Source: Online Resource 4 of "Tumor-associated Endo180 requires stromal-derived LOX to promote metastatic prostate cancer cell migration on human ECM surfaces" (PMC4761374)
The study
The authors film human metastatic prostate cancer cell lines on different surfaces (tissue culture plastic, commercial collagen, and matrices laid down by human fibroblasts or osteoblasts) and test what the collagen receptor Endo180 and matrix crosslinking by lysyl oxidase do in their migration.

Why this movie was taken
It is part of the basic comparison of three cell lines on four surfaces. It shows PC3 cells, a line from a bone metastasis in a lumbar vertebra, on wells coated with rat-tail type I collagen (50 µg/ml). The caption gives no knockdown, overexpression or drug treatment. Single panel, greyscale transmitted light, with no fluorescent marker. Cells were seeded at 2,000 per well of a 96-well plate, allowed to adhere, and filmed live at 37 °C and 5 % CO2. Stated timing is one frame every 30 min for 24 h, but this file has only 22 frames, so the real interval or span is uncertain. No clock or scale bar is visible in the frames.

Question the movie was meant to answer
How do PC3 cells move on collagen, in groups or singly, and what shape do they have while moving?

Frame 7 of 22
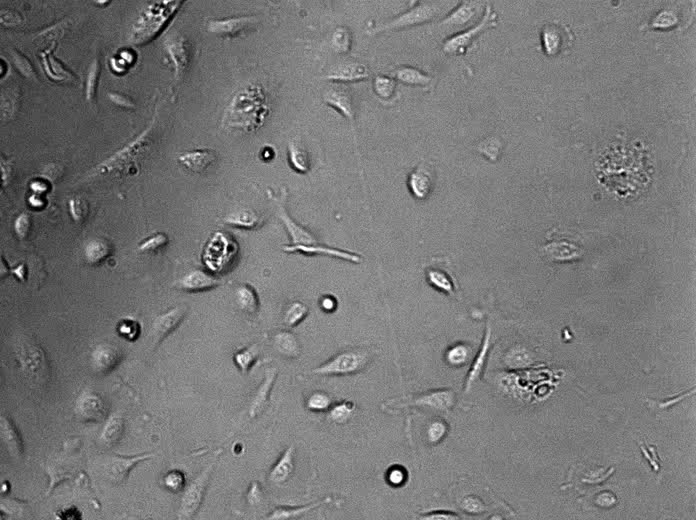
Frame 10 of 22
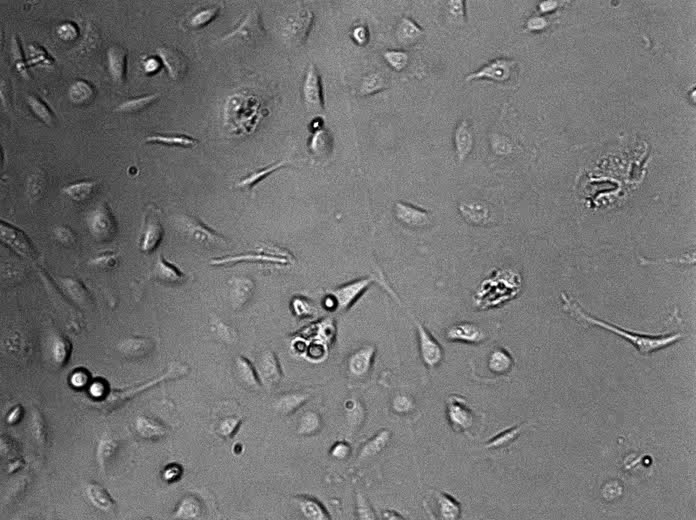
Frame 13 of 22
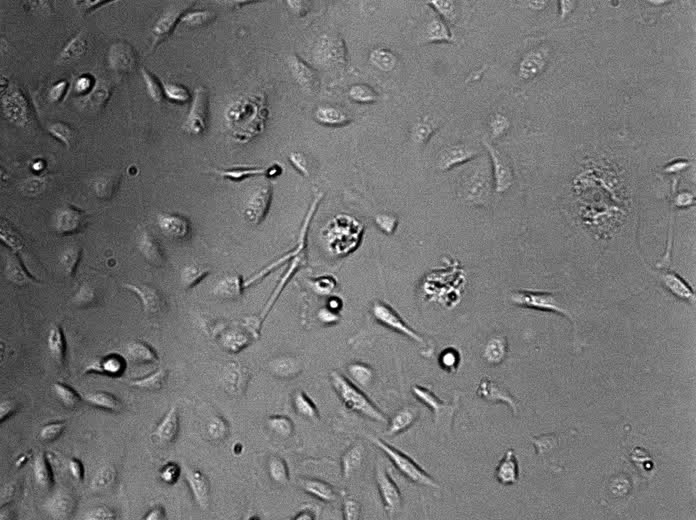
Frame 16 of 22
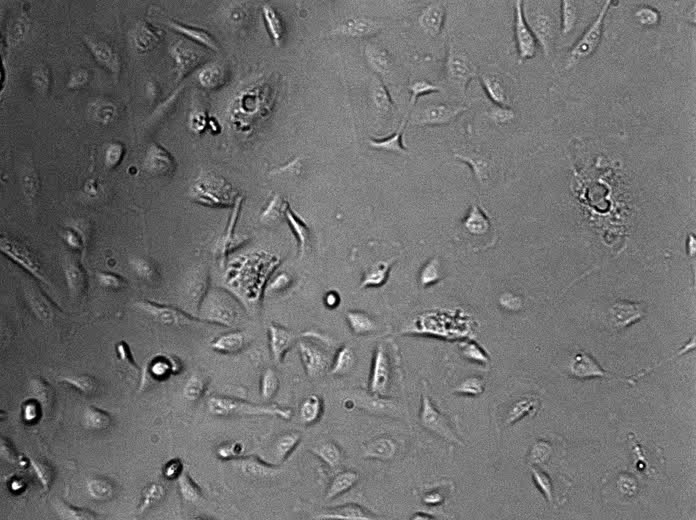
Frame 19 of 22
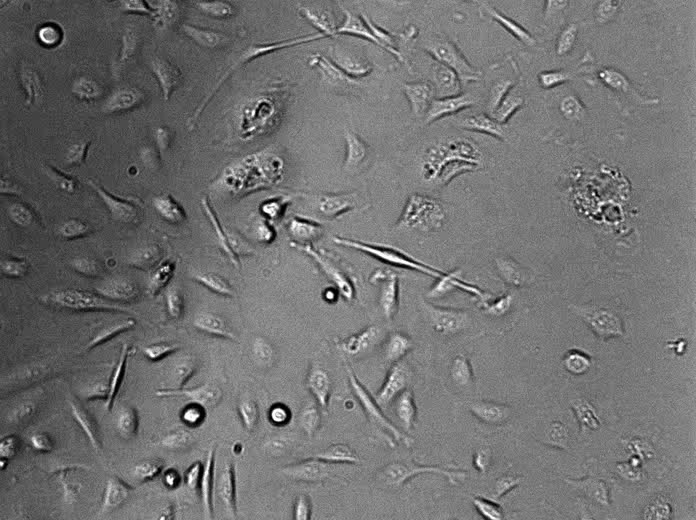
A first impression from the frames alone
Vacuole size appears to rise and fall reversibly with cell rounding and respreading. Seen: the cell contracts from a long spread shape (frames 1 to 4) into a compact oval (5 to 7). It then carries a few very large round vacuoles while rounded (about 9 to 13). When it re-elongates and flattens (14 to 19), the large vacuoles give way to many small granules. It keeps travelling throughout, so this is not simple terminal vacuolation. Known: cells that quickly lose adhesive area must store or internalise plasma membrane and may form large vacuole-like dilations or macropinosomes. Inference: the vacuoles may be a membrane and volume reservoir that fills during retraction and is returned during spreading. Lysosomal or osmotic swelling, and the greater thickness of a rounded cell, are alternatives.

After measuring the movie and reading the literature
Vacuoles swell and break up in moving cell
One crawling prostate cancer cell contracted, carried a few large bubbles and then flattened with many small ones, but bubble size did not follow how far the cell was spread, and a large bubble was also seen when the same cell was flat.

The tests that would settle this claim, vacuole volume in 3D and a membrane or fluid label at short intervals, cannot be run on this movie. The one that could, vacuole size against spread area, was null in both cells measured.

PC3 cells on collagen move singly, and a few in this field are far more vacuolated than their neighbours. The reader followed one and proposed that its vacuoles fill as it rounds and empty as it respreads.

The sequence of shapes is real, in one cell and once. The cell starts long and flat with two or three vacuoles, contracts at frames 4-5, is a compact oval at 6-8, carries a few large rings around 9-13, and is elongated and full of small granules at 14-19. Its outlined area falls from about 2,300 to 1,100-1,200 px and returns to about 2,000.

The coupling is weak. Hand-measured vacuoles are 6.5-8 px when the cell is most compact, no larger than the 9.5-10 px at the start; rings of 13-17.5 px come later. At frame 20 the cell is flat again and has a ring of 13.5-16 px. An unpicked ring search finds rings of 12 px or more in 8 of 10 compact and 7 of 10 spread frames of this cell, and in 5 of 9 and 7 of 10 of a second cell. Against my reading, roundness does correlate with ring size (rho 0.64, p=0.002; second cell 0.42, p=0.07). That is partly built in, since larger circles fit only in wider outlines, and the search draws some false rings. Image contrast follows area in both cells (-0.87, -0.72), as expected if a thicker cell shows its vacuoles better. After respreading the cell has more granules than before, so it does not return to its starting state.

A third cell, near-stationary and flat, gains and loses a 14.5-17 px ring without rounding, although this might be a nuclear outline. Four other movies, checked by eye, give one partial case and no full cycle.

The likeliest account is ordinary swelling, fusion and fragmentation of endocytic or lysosomal vacuoles, with thickness altering visibility. That is inference: cause and organelle are untested, and frames are about an hour apart if the file spans 24 h.

The source paper scores migration mode and speed and shows nothing on vacuoles in the passages searched or in Figs 2, 3, 5 and 6. The nearest result is the giant vacuole of detached, actin-disrupted mammary cells, which breaks up on re-adhesion. What is left as new is a single contradicted example in an attached, untreated cell.

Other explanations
1. Purely optical (thicker rounded cell shows vacuoles already there): about 20% as the whole story. For: contrast vs area -0.87 and -0.72. Against: discrete 13-19 px rings at f10 and f12, and 13.5-16 px in the flat cell at f20. Very likely a contributor. Focus drift could not be excluded: the speck test failed and the supposedly empty-patch measure in a check varied because cells enter it.
2. Shape-coupled vacuoles, a mild relative of the detachment-induced giant vacuole (PMC11542918): about 12%. For: order of events in A; roundness correlation (0.64 automatic; 0.51 hand, f4-20 only). Against: null area relation in 2 of 2 cells, no full detachment, no single giant vacuole, flat-cell ring at f20.
3. Membrane reservoir filling on retraction and returning on spreading: about 5%. Against: hand-measured vacuoles do not grow during f4-8, and the granules do not go back to the starting level. The automatic search gives 11-15 px in f4-8, but its larger values (f7-8) look false on the overlay.
4. Engulfed cells or debris, about 3%. Separately, a wrong link at frames 3-4-5 (about 10%) would remove the 'before' state under any explanation.

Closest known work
PMC11542918 (opened in passages): nearest. Suspended, actin-disrupted MCF-10A cells form a giant vacuole by a macropinocytosis-like process; after re-adhesion it breaks into smaller vacuoles that are eliminated as the cells take an adherent shape. Same: large vacuoles give way to small ones on respreading. Differs: suspension plus latrunculin, other cell type, single giant vacuole, full clearance. Left as new: only that one adherent, untreated, moving PC3 cell passes through a similar sequence, contradicted by a large ring when flat.
Abstract only, not opened: PMC10803372 (reversible vacuolation through PIKfyve inhibition); PMC5342458 (vacuolization review); PMC4445067 (curcumin vacuolation in PC-3M, not PC-3); PMC3728925 (membrane reservoirs in spreading).

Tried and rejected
First automatic segmentation and blob detection leaked into neighbours and was discarded. The hand-picked ring fit failed on crowded vacuoles (A f11, C f14 and f20). The unpicked ring search finds the clear rings but gives false ones; its roundness correlation is reported although it goes against my reading. Registration showed mostly sub-3 px, at most 6.4 px, vertical shift. Two focus checks were spoiled by passing cells. Total dark-pixel count vs area in A: -0.41, p=0.07 (f1-20), -0.07, p=0.80 (f4-20): more dark pixels when compact over the whole series, weakly in favour of the first reader, but dark pixels are not a volume.

